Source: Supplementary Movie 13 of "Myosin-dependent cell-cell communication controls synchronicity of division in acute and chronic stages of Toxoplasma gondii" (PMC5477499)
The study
The authors examine what the myosin motors of this intracellular parasite do, and use fluorescence recovery after photobleaching (FRAP) to test whether parasites sharing one vacuole or cyst exchange soluble material.

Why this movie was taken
It tests bradyzoites, the slow-growing cyst-forming stage. Wild-type type II strain ME49 parasites stably expressing GFP (green) were switched to bradyzoites in culture with alkaline medium and filmed at day 14 of differentiation; the printed label reads "in vitro cyst, day 14". GFP reports parasite cytoplasm. Single panel. The first frame carries numbered boxes: red box 1 (S1:1) is the area to be bleached; boxes 2 (green), 3 (blue) and 4 (yellow) are other areas in the cyst where intensity is measured. The general protocol was three images, two full-power 488 nm bleaches, then images every 5 or 10 s. The last frame's clock reads 03:10, apparently min:s; the first frame shows no clock. No scale bar is visible in the frames supplied.

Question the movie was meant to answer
After one area of the cyst is bleached, what happens to GFP fluorescence there and in the other parasites over the next few minutes?

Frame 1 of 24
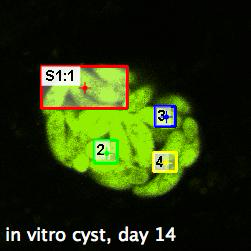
This is a cyst of bradyzoites, the slow-growing stage of Toxoplasma, packed inside one vacuole in a host cell; neither the host nor the cyst wall is labelled. Each parasite is bounded by its own membranes, and soluble GFP fills its cytoplasm. GFP diffuses through continuous cytoplasm within seconds but does not cross intact membranes. In tachyzoites, the fast-growing stage, sisters dividing within a shared vacuole are known to stay joined at their basal ends through a residual body, which lets proteins pass between them. The bleach asks whether such bridges persist in bradyzoites: connected parasites should refill the bleached area while losing GFP themselves, whereas isolated ones should stay dark, with their neighbours unchanged. A parasite only partly inside the box could also refill from its own unbleached half.

The cyst appears to be in its pre-bleach state, since parasites inside region 1 are still about as bright as the others. Elongated bodies lie at varied angles rather than in a clear rosette, and dark unlabelled gaps separate many of them, notably toward regions 3 and 4. Any bridges are not resolved, so close packing alone says nothing about connection. The central parasites look nearly saturated, which could hide modest GFP losses there.

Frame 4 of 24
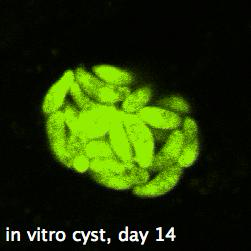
The cyst is still at its pre-bleach baseline: GFP has not dropped in the target area or elsewhere, and no parasite has visibly moved or changed shape. Low-power imaging has therefore not noticeably bleached the GFP, although saturated parasites could hide a small loss.

With the boxes gone, the target area proves to hold several separate bradyzoites: one along the cyst edge, one at the outer top, and narrower ones lying obliquely between them. Most lie largely within the bleached area, so little unbleached cytoplasm of their own would be left to refill them. Substantial recovery would then point to GFP arriving from other parasites, though unbleached cytoplasm above or below the focal plane could also contribute. Regions 2 and 3 each fall mainly on one bright parasite, while region 4 straddles the ends of neighbours and a dimmer gap, making it a less clean readout of a single cell. Dark seams separate many bodies, but thin basal connections could lie out of focus.

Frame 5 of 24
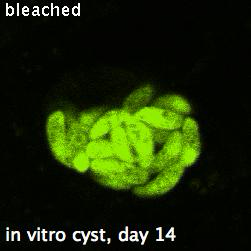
The bleach has destroyed GFP fluorescence in the targeted bradyzoites: the edge, outer and oblique parasites keep only about 3% of their earlier displayed brightness. They have presumably not left; their GFP simply no longer emits. The unbleached parasite along the cyst flank keeps a bright, rounded end right beside the dark group, only modestly dimmer than before, so no large rapid loss of its GFP into these neighbours is evident.

GFP also fell outside the marked area. The parasite bordering the target on the other side lies mostly beyond the box, yet it dimmed to roughly half along its whole visible length, without a bright-dark split. Just below the target, a saturated body that ran along the box edge has given way to dim cytoplasm. Partial bleaching of cells that reach the edge, followed by rapid mixing within each cytoplasm, explains both; a bridge into a bleached cell could look similar. Deeper central parasites also changed outline and a far-side parasite brightened, which suggests a slight focal shift on top of the bleaching. This is the starting point for recovery, so exchange cannot yet be judged.

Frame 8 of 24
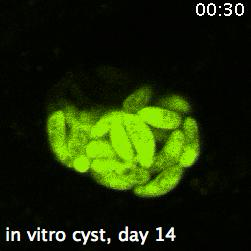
The bleached bradyzoites have not refilled in the first 30 seconds. GFP mixes through one cytoplasm within seconds, so a wide, open connection to a bright neighbour should already have restored much of the signal. Instead the target stays nearly black. Its faint haze rose from about 3% to 5% of the pre-bleach brightness by 0:10 and then stopped rising; residual GFP mixing within the cells or a focal step fits that better than a steady supply from neighbours.

The dimmed parasite bordering the target is a useful second test: it gained only slightly by 0:10 and then held steady, although its inner end lies against a very bright parasite, so contact alone is not equalising their GFP. The flank parasite also keeps its signal.

The deeper central parasites regained brightness and sharp outlines, mostly within 10 seconds, while an outer far-side one faded, so their dip was largely focal. The body along the target's edge did not return: with the rest of the cyst looking almost as it did before the bleach, it still shows less than half its former brightness. Its GFP loss is therefore real and lasting, most likely partial bleaching. Slow transfer through narrow bridges remains possible.

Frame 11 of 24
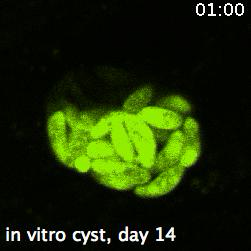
The bleached bradyzoites still have not refilled after a minute. The slight haze outlining them has not clearly grown since 30 seconds, which makes a steady trickle of GFP from the neighbours less likely. Residual fluorescence or out-of-focus light now explains it better, though very slow exchange is not excluded.

The dimmed parasite bordering the target also stays evenly dim against its bright neighbour. The flank parasite keeps its signal, so the likely donors show no obvious loss, within the limits set by saturation.

In between, the central parasites' outlines changed for about 20 seconds, then returned almost exactly to their earlier arrangement. Such reversal across most of the cyst suggests a passing focal shift rather than gliding or GFP redistribution. The partly bleached cytoplasm along the target's edge looked brighter during that excursion and fell back with it, so that gain was not refilling. The target stayed dark at the slightly different depth too, so no bright reserve of unbleached cytoplasm appeared in the adjacent plane.

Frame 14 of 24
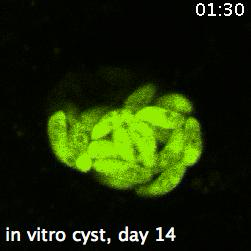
The bleached bradyzoites still have not regained GFP after 90 seconds. The haze outlining them is no stronger overall than at one minute: it is a little weaker in the edge parasite and a little stronger in the outer one, with no general rise of the kind steady inflow from neighbours would produce. Residual or out-of-focus fluorescence remains the better explanation. The dimmed parasite bordering the target also remains dim where it meets its bright neighbours, and the flank parasite keeps its signal.

The central parasites now appear partly merged: the seam between two of them shortened over 20 seconds, changing most by 1:20, then became slightly clearer again. Another small focal shift or slight movement, bringing overlapping bodies into the plane, explains this better than cell fusion; saturation also hides boundaries, so it is not evidence of a bridge. Small dark spots within some bright parasites are probably GFP-excluding organelles or storage granules, which bradyzoites are known to accumulate, although gaps between overlapping cells could look similar.

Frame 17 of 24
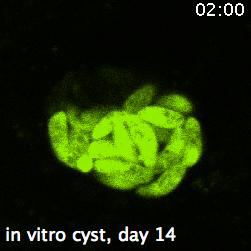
The bleached bradyzoites remain isolated from their neighbours' GFP two minutes into the recording: the target is as dark as at 1:30, and its faint haze has not grown. The dimmed bordering parasite has not brightened either, despite lying against a saturated neighbour.

The flank parasite holds its signal over these 30 seconds, including at the rounded end nearest the dark group. A parasite leaking GFP into bleached neighbours should dim first or most while they brighten, and neither change is seen.

In the centre, the seam between the two partly merged parasites has reopened, mostly in the last 10 seconds. Those cells had therefore not fused; overlap in the imaged plane had probably hidden their boundary. One dark spot I suggested might be an organelle now lines up with this seam, so it is better read as part of the gap. Another, inside a bright far-side parasite, persists and remains a plausible organelle or granule.

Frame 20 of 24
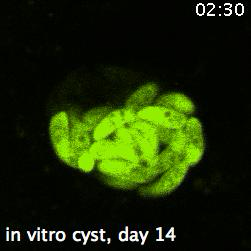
The bleached bradyzoites still receive no detectable GFP from their neighbours at 2:30: the target stays nearly black, and its faint haze is no stronger than at two minutes. The dimmed bordering parasite has not caught up with the bright cell at its inner end, so that pair still behaves as two separate cytoplasms.

The flank parasite keeps its overall signal to within a few per cent. Its end beside the dark group is about 5% dimmer while its far end is, if anything, slightly brighter. A slight tilt or change of the imaged plane fits that opposite pattern better than leakage, since free GFP would even out along one cytoplasm and the dark group gained none.

In the centre, the seam between the two parasites blurred at 2:10, cleared at 2:20 and is partly hidden again now. Such back-and-forth fits small shifts in the imaged plane through overlapping cells, not fusion or GFP exchange. The dark spot in the bright far-side parasite persists through these shifts and is now rounder and sharper, strengthening the case for a GFP-excluding organelle or granule, though its identity is unmarked.

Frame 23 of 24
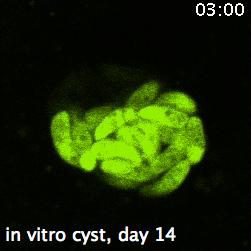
The bleached bradyzoites remain cut off from their neighbours' GFP at 3:00: the target is as dark as at 2:30. A wide cytoplasmic route should have shown itself by now, so these cells most likely either lack bridges to bright parasites or have bridges too narrow or blocked to pass GFP at a detectable rate. The flank parasite keeps nearly all of its signal beside the dark group.

The dimmed bordering parasite brightened slightly, but at its outer end, away from the bright cell it touches. That is the opposite of inflow from that neighbour.

The largest change of view since the bleach came at 2:40 and 2:50: a central parasite looked narrower and better separated, parasites at the side opposite the target dimmed, and an outer far-side one brightened. By 3:00 this had reversed only in part. A focal shift that is now partly one-way explains these changes and the bordering parasite's gain together; the whole cyst has also drifted slightly, its far side a little more than its flank.

The dark spot in the far-side parasite keeps its place within that cell but is less round and lies where bright and dimmer regions meet. An organelle and a gap between overlapping cells both remain possible.

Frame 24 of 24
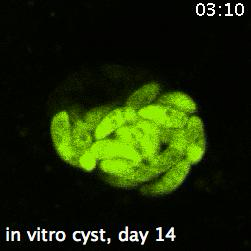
The bleached bradyzoites end the recording still without detectable GFP from their neighbours: about three minutes after the bleach, the target remains near 5% of its pre-bleach brightness, the level it already had at 0:10. The bordering parasite stays dim beside its bright neighbour, its slight gain at the outer end fading again, and the flank parasite keeps its signal.

In the last 10 seconds, a small dark spot became clearer inside a central parasite, while the seam across its outer end blurred. The dimmer cells between the target and the centre look slightly sharper and brighter, but this is no larger than earlier fluctuations. Another slight focal change explains these better than GFP transfer.

The bleached bradyzoites therefore behave as cytoplasms separate from their bright neighbours, unlike the connected tachyzoites known from other work, whose bleached cells refill within about a minute (PMC6372287). Tachyzoites sharing a vacuole typically divide in synchrony, whereas bradyzoites in culture are reported to lose that synchrony (PMC12306163); lost connections could help explain the difference, which this movie does not test. One bleach in one cyst cannot exclude very slow exchange, bridges within the bleached group, or bridges between unbleached parasites, particularly where saturation hides small losses.

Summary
Day-14 bradyzoites share one cyst, but each fills its own membrane-bound body with soluble GFP. GFP mixes quickly through continuous cytoplasm and cannot cross intact membranes, so refilling of bleached parasites would reveal open bridges. Before the bleach, the packed parasites kept a steady signal (frames 1–4). The bleach cut a group at one side of the cyst to about 3% of its displayed brightness. It also roughly halved a bordering parasite and dimmed a saturated body along the target's edge, both largely outside the marked box (frame 5), probably by partial bleaching and mixing within those cells. The target's faint haze reached about 5% by 0:10 and stayed there to 3:10. The dimmed edge cells did not refill from bright neighbours; their later brightness changes rose and fell with the imaged plane. The flank parasite dimmed modestly near the target at the bleach, then held steady apart from a slight late decline at that end. Central outlines and seams shifted repeatedly, at first reversibly and after 2:40 only partly so, while the cyst drifted slightly. Focal change or movement fits this better than GFP redistribution. Overall, the bleached parasites behaved as cytoplasms separate from their bright neighbours.

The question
The bleached bradyzoites showed no sustained GFP recovery over about three minutes beyond the small rise in the first 10 seconds, and the other parasites showed no later loss attributable to transfer. Frame 4 against frame 5 shows the bleach; frames 8, 14, 20 and 24 show the lasting darkness. For rapid exchange into this group, the movie gives a clear negative answer. The study's companion movies show what exchange looks like: a bleached ME49 wild-type tachyzoite rose from about 20% at 10 seconds to over half its signal within about a minute while its neighbours dimmed (Supplementary Movie 10), and bleached parasites in day-2 to day-6 cysts partly refilled while a parasite beside them dimmed (Supplementary Movie 12). For this cyst as a whole the answer is partial: bridges among the bleached cells, or among unbleached ones, would not show, very slow transfer remains possible, and near-saturation could hide small donor losses. This is one bleach in one cyst.

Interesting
First, unbleached parasites differ in brightness, and neighbours keep those differences to 3:10 (frames 14–24). Separate cytoplasms with different GFP levels could explain this, but depth and partial bleaching also contribute, so I am only moderately sure. Unsaturated z-stacks before bleaching, normalised to a second cytoplasmic marker, would test it.

Second, cells at the target's edge lost GFP beyond the box and never regained it (frames 4, 6, 8 and 11). Partial bleaching is the likeliest cause. A bridge that drained them into bleached partners should also have brightened those partners, which stayed dark, but a bridge is not excluded; confidence is moderate. Because the earlier-stage companion cysts show exchange with an adjacent parasite, a box covering several parasites could enclose a connected pair. Bleaching one parasite at a time, with faster imaging, would separate these.

Third, bodies lie at varied angles without a clear rosette (frames 1 and 24). Loss of basal tethering could allow this, but so could crowding, or a rosette cut obliquely; tachyzoites lacking a normal central residual body can lose rosettes yet stay connected (PMC6785269). Confidence is low. Marking basal ends and residual bodies, then imaging in 3D or by electron microscopy through differentiation, would show whether disorder accompanies bridge loss.

Fourth, a small dark spot keeps its place within one far-side parasite despite focal changes (frames 14, 20 and 24). It could be a GFP-excluding organelle or amylopectin granule, but it lies where bright and dimmer regions meet, so a gap is possible and confidence is low. Membrane and polysaccharide labels with faster z-stacks would distinguish these.

